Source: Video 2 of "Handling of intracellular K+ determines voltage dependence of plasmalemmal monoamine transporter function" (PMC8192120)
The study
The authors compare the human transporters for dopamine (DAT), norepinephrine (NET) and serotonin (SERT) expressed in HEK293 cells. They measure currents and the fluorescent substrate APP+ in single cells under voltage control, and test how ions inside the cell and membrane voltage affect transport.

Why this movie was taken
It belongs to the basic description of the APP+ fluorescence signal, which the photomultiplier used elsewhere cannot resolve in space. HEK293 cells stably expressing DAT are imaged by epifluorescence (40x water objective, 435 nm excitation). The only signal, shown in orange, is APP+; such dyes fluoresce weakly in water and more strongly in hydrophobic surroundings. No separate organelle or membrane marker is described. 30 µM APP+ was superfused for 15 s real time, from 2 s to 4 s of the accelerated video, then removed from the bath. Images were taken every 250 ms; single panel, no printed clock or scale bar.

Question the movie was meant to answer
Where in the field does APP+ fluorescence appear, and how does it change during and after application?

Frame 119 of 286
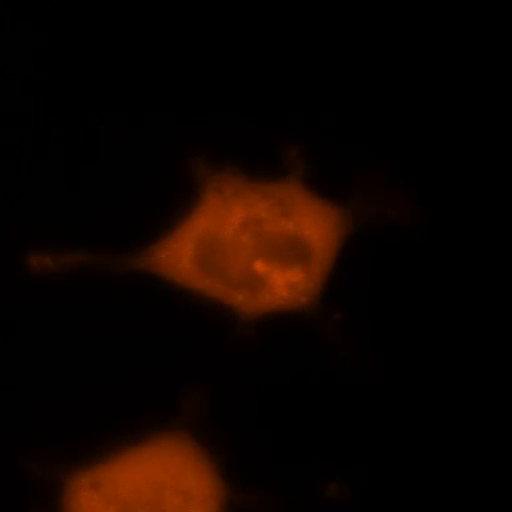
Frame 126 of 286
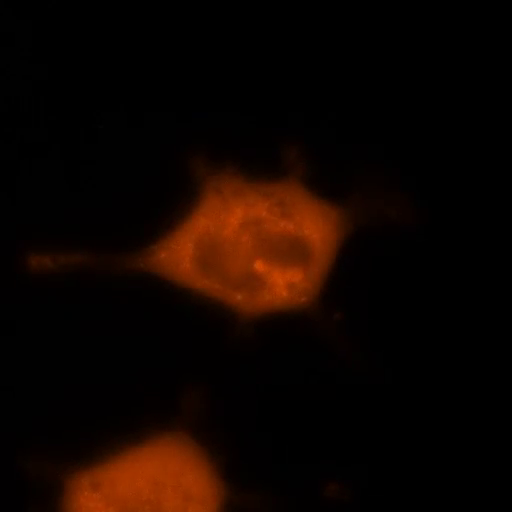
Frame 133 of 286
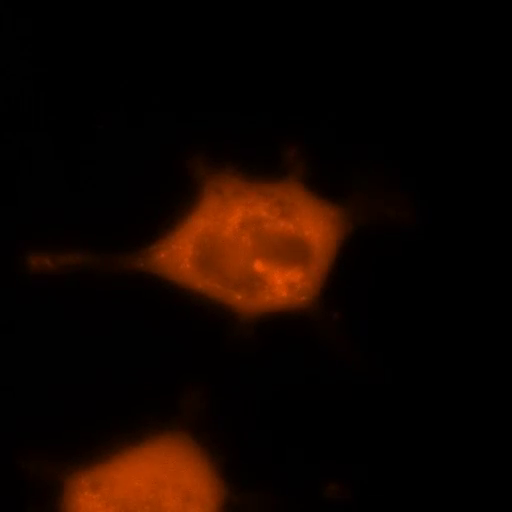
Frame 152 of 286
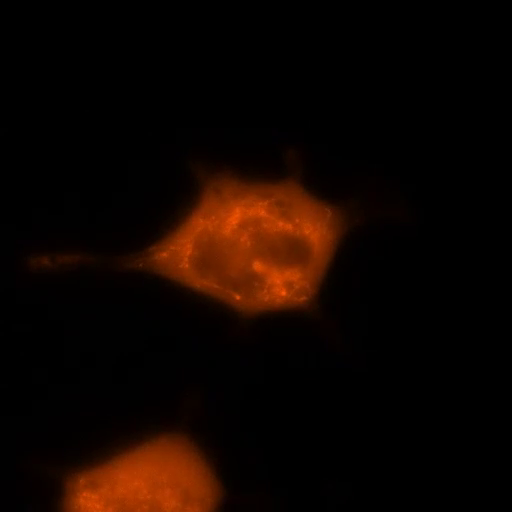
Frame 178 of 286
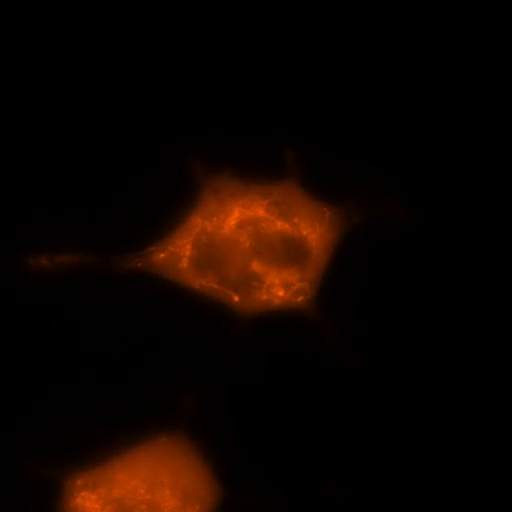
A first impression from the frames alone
After washout, APP+ leaves the diffuse cytoplasm while thread-like organelles hold or gain signal. Seen: once brightening stops, haze falls while threads sharpen, and some gain slightly. Uniform bleaching or loss of out-of-focus background would not make threads gain. Inference: free APP+ keeps moving from cytosol into a second compartment. Thread shape and a permanent cation favour energised mitochondria, which would act as a sink behind DAT, keep free cytosolic substrate low and limit reverse transport. APP+ signal would then depend on mitochondrial potential as well as DAT. Some ER is not excluded.

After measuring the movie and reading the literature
Dye leaves the cytoplasm but lingers on organelles
In three cells carrying the dopamine transporter, after a fluorescent substrate was washed away the even glow inside the cell faded faster than the thread-like or grainy structures, which stood out more for about ten seconds and then levelled off, although most did not become brighter.

No organelle marker, uncoupler, dye-only bleaching control or z-stack exists for these movies. What the threads are, and whether they affect transport, is therefore untested.

What is seen: APP+ first fills DAT-expressing HEK293 cells with an even glow. Threads then appear around the dim regions, along the lower edge and at the process base, and remain after washout. From frame 137 to 178, about ten seconds, the diffuse level fell 20% and 21% in the two cells, but the brightest 1% of pixels fell only 2-3%. Local contrast rose by 35% and 32%, then levelled off. The interior of the cell in Video 1 did the same more weakly, contrast +11%. So preferential retention is counted in 3 of 3 DAT cells from two movies. In the single untransfected cell of Video 3, contrast fell.

The claimed gain mostly fails. Threads lose raw brightness on average. Pixels that gain make up 3.0%, 1.6% and about 0% of the three cells, and their summed gain is at most 1.8% of the loss.

Uniform bleaching and removal of smooth haze do not reproduce the change in the main movie. The strongest rival is refocusing plus haze loss. A 2.5-3 px blur with added haze does match the earlier contrast, but makes the brightest pixels too bright and fine texture too weak. I keep focus as a likely contributor. Bath washout surely supplies part of the haze loss.

What is inferred: in all three cells a compartment filling reversibly over 16-21 s describes the contrast better than instant equilibrium or an irreversible sink. This favours delayed partition and speaks against a powerful sink that keeps emptying the cytosol. The fits are descriptive; brightening of dye as it settles into membranes would look alike.

Thread shape suggests mitochondria, and a related cation loads them in an FCCP-sensitive way in the nearest paper I opened (PMC6107127). That paper also says APP+-type dyes label mitochondria, nucleoli and other organelles and bind membranes, so ER or general adhesion stays open. Two APP+ papers could not be opened.

The authors show this same cell and state that APP+ adheres to intracellular membranes and remains after washout, and they call it trapping. The other APP+ figures opened, Figures 1, 2 and 2-supplement 1, have no spatial information. What is left is a modest kinetic detail in three cells: part of the APP+ signal after loading reflects later redistribution.

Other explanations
1. Bath dye above and below the cell washing out: certainly contributes to haze loss. A bath-exposed particle in Video 3 falls 113 to 18 from frame 136 to 160, similar to the fast haze phase (about 17 frames). It does not raise band-pass contrast (haze subtraction). Contributor 80%, sole cause under 10%.

2. Focus drift plus haze loss, the strongest rival. Against my reading: blurring frame 178 by about 2.5 px (cell 1) or 2.5-3 px (cell 2) and adding smooth haze does match the contrast at frame 137, and the outline-sharpness measure is too insensitive to refute it. For my reading: that blend makes the brightest 1% too bright (220 against 213; 212 against 193), and blur that strong gives too little fine texture (0.14-0.18 against 0.21; about 0.15 against 0.29). With blur and scale both free, structures at 137 still need scaling to 0.78-0.84 (cell 1) or 0.67-0.68 (cell 2) of those at 178, but the residuals barely distinguish blur levels. Contributor 45%, sole cause 12%.

3. Bleaching: late decay, frames 200-285, is about 0.08% per frame for haze, predicting about 3% over frames 137-178 against 20% seen; no dye-only control. Sole cause 5%.

4. ER or general membrane adhesion, as the authors word it: not excluded; 30%.

5. Rising quantum yield as dye settles into membranes without net movement: not excluded; 20%.

6. Organelle motion through fixed masks: real, avoided by the per-frame measure.

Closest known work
Nearest opened: PMC6107127. The fluorescent MPP+ mimic 4'I-MPP+ is imaged with MitoTracker and reported as mainly mitochondrial in MN9D and HepG2 cells; FCCP spreads it through the cytosol and lowers cellular uptake. It also states that APP+-type 4'-dimethylamino derivatives were already reported in organelles of live cells, mitochondria, nucleoli and others, with non-specific membrane binding. Same: cation class, organelle retention, effect of FCCP on net uptake. Differs: 30-60 min loading, other cells, no second-by-second washout. Left as new: only the time course, a delayed and levelling organelle/cytosol contrast over 10-20 s around a 15 s pulse, in 3 cells.

PMC3656749 (Karpowicz 2013, APP+) and PMC3308769 (Solis 2012, APP+ and SERT): tried, not in the open collection; either could already contain this.
PMC6977090 (opened): NTUA uptake by NET in nerve terminals, washout over minutes, faster with tyramine; vesicular storage proposed, organelles not resolved.
PMC9503009 (opened): APP+/ASP+ as SERT substrates; no passage on mitochondria found.
PMC9757607 (opened): Miro1 mutation with altered mitochondrial calcium handling lowers transporter-dye uptake; different mechanism.

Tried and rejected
Raw thread gain as a general fact: rejected (0 of 3 cells on average). Transfer into threads as the main fate of the haze: not supported (visible gain 1.8%, 0.9%, under 0.1% of loss), though quantum yield is unknown and gains hidden under falling haze are missed. Irreversible sink: poor fit in 3 of 3. Codec repeats and saturation: do not explain it. Outline sharpness as a focus test: too insensitive to count. The first Video 1 measure was dominated by a bright rim that collapses at washout (about 28 to 18) and went against the claim; the interior was then measured instead, an analysis choice made after seeing it. Source text and its video figure were opened before all measurements were finished.

